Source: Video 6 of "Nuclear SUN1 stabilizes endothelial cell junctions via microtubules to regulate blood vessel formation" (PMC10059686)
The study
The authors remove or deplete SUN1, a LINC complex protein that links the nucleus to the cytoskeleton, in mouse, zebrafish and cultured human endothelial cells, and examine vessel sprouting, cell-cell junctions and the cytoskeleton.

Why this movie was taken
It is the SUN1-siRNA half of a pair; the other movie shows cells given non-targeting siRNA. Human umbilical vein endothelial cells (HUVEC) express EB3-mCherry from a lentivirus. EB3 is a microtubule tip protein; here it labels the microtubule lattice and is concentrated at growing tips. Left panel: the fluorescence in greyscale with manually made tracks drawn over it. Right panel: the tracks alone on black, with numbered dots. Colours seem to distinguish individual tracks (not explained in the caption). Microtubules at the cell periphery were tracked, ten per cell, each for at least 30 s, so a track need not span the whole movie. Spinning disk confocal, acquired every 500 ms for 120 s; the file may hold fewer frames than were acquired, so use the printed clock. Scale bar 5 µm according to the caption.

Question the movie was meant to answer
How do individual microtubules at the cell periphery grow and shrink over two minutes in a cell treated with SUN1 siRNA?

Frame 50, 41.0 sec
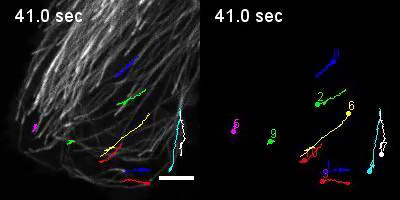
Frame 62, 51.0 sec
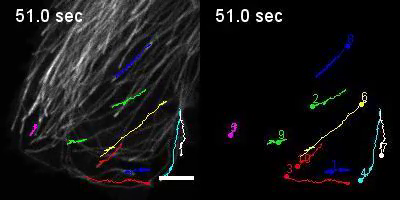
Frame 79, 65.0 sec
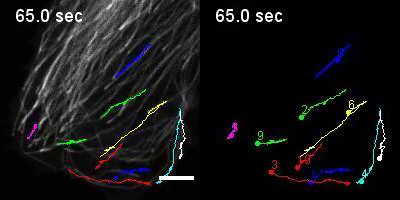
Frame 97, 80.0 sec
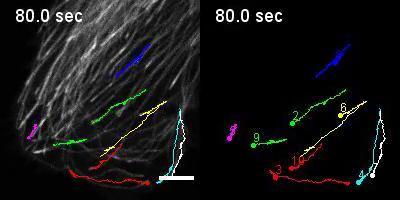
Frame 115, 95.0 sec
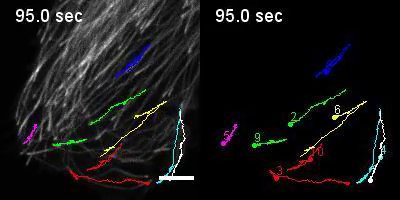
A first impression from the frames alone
Two microtubules stop shrinking at nearly the same place, about 17 s apart. Frames: tip 3 retreats along the margin and stalls near 60 s. Tip 1 later moves onto the same route, holds briefly near 73-75 s close to tip 3's end, bursts past it, and stalls from 77.5 s within about 1 µm of tip 3's deepest point. Tip 3 then regrows; tip 1's track ends. Established: in other systems rescue can be concentrated at lattice sites, CLASP-rich regions, crossings or bundles. Inference: a fixed local feature (bundle entry, adhesion, crossing or organelle contact) may stop depolymerisation here. The two lattices may have been bundled along the margin, since tip 1 retreats along tip 3's path. The notes treated the two stops separately and stressed end-by-end control; a shared site adds control by place. Two events could coincide by chance.

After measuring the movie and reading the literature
Two shrinking microtubules end near one corner
Two tracked microtubules shrink along the same cell edge to within about 1 µm of a corner where the edge bundle splits, but the second runs past the first one's stopping point and its record ends within about 2 seconds, so a shared stopping place is not shown.

The decisive tests are missing or came out against the claim. Tip 1 did not stay where tip 3 stopped; stops could not be mapped across enough tracks; and a brightness test could not show that the lattice survived beyond the corner.

A place where depolymerisation ends would be a form of local control. The first reader proposed one at the cell margin because tips 3 and 1 stop there in turn. That is one pair of events in one cell, and only one of the two tips has a sustained stall.

Tip 3 does stall. It shrinks along the margin, reaches its deepest point at about 57 s and stays about 6 s. It then creeps outward about 1.2 µm, partly off its old path, more than local drift allows. It ends outside the earlier cell edge, so this is not clean regrowth.

Tip 1 joins the margin after a sudden 1.4 µm jump, either a retreat down a faint arch or a switch of filament. Its sustained pause, 71.7-75 s, is 1.6-1.9 µm short of tip 3's deepest point. It then passes that point and ends 1.1 µm beyond, slowing over the last three frames before the track vanishes. The slowing favours the first reader; the length of record, about 2 s, is too short to call it a stop.

The corner offers ordinary reasons. The margin bundle fans into three strands there and meets another filament, so a tip would be hard to follow. Two random stops on this route fall this close 27% of the time, or 14-19% if the route is longer and tip 3's stop is fixed.

The strands above the corner remain visible. With overlay masked, however, they dim 9-18% after tip 1 arrives, like the left filament (12%) and the margin (7-25%). The test hardly registers tip 3's passage, so it settles neither view.

The control movie shows no shared stop; automatic mapping failed.

The paper draws tip 3's shrinkage in Figure 5G and quantifies rates; the passages read do not mention stop positions. Bundle-limited depolymerisation and CLASP-promoted rescue are known in vitro.

Shown: tip 3's stall and a shared route. Not shown: a shared stopping site. Untested: any cause. Raw frames without overlay beyond 79 s would decide.

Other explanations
(a) A fixed local stop (bundle entry, adhesion, organelle, CLASP): about 0.1. For: both ends lie near a bend and junction; tip 1 slows there. Against: the end points differ by 1.1 µm, tip 1 goes past tip 3's point, one pair, no marker.

(b) Tracking only (tip 1 lost in the fan while still shrinking, or switched filament at the 1.4 µm jump): about 0.4, part of the favoured reading. For: the track ends at once after the corner; overlays cover the fluorescence; strands and left filament dim afterwards. Against: a faint lower arch lies where the jump lands in frames 66-72, so the jump may be a genuine retreat; and the dimming is not specific.

(c) Two independent ordinary stops close by chance: about 0.45, the rest of the favoured reading. For: 14-29% chance of this closeness. Against: tip 1's last pause is too short to call a stop.

(d) Tip 1 halted by tip 3's end in a bundle: about 0.03. Against: tip 3 was about 2.2 µm away at (75,177) by then.

(e) Drift or spliced frames: about 0.02. Frame differences are uniform; local shift about 1 px over frames 65-104.

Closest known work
Nearest opened: PMC3578873. MAP65 bundling in vitro raises rescue, limits how far bundled microtubules depolymerise, and keeps ends close together. Same: ends near one another in a bundle. Differs: plant MAPs, purified, many events.

PMC7280784 (opened in part): CLASP promotes repair and lattice rescue in vitro. Differs: no shared site between two microtubules in a cell.

PMC3260198 (abstract only): GMPCPP islands give reproducible rescue, in vitro, on the lattice.

PMC5665473 (abstract only): CLASP1 and microtubule growth in endothelial branching.

What is left as new: only the unproven idea of a shared stop for two neighbouring microtubules at a margin corner. Searches were limited to openly licensed titles and abstracts.

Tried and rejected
Drift as the cause of tip 3's outward creep: local shift about 1 px against about 9 px for the tip; rejected for frames 65-104, while registration from frame 115 failed on two patches.
Unmasked margin brightness: falls in columns 78-81 and 84-87 but is flat or rises in others, partly from overlay, so not used.
Masked brightness before and after each passage: does not separate a halt from further shrinkage. An earlier reading that no strand is lost above the corner was dropped because of it.
Automatic tracking of all tips to map every stop: failed where same-coloured labels or traces overlap (for example tracks 4 and 10 of Video 5, 6 and 10 of Video 6).
First automatic tracking of tip 1 locked onto an old trace, replaced by per-frame blob lists.

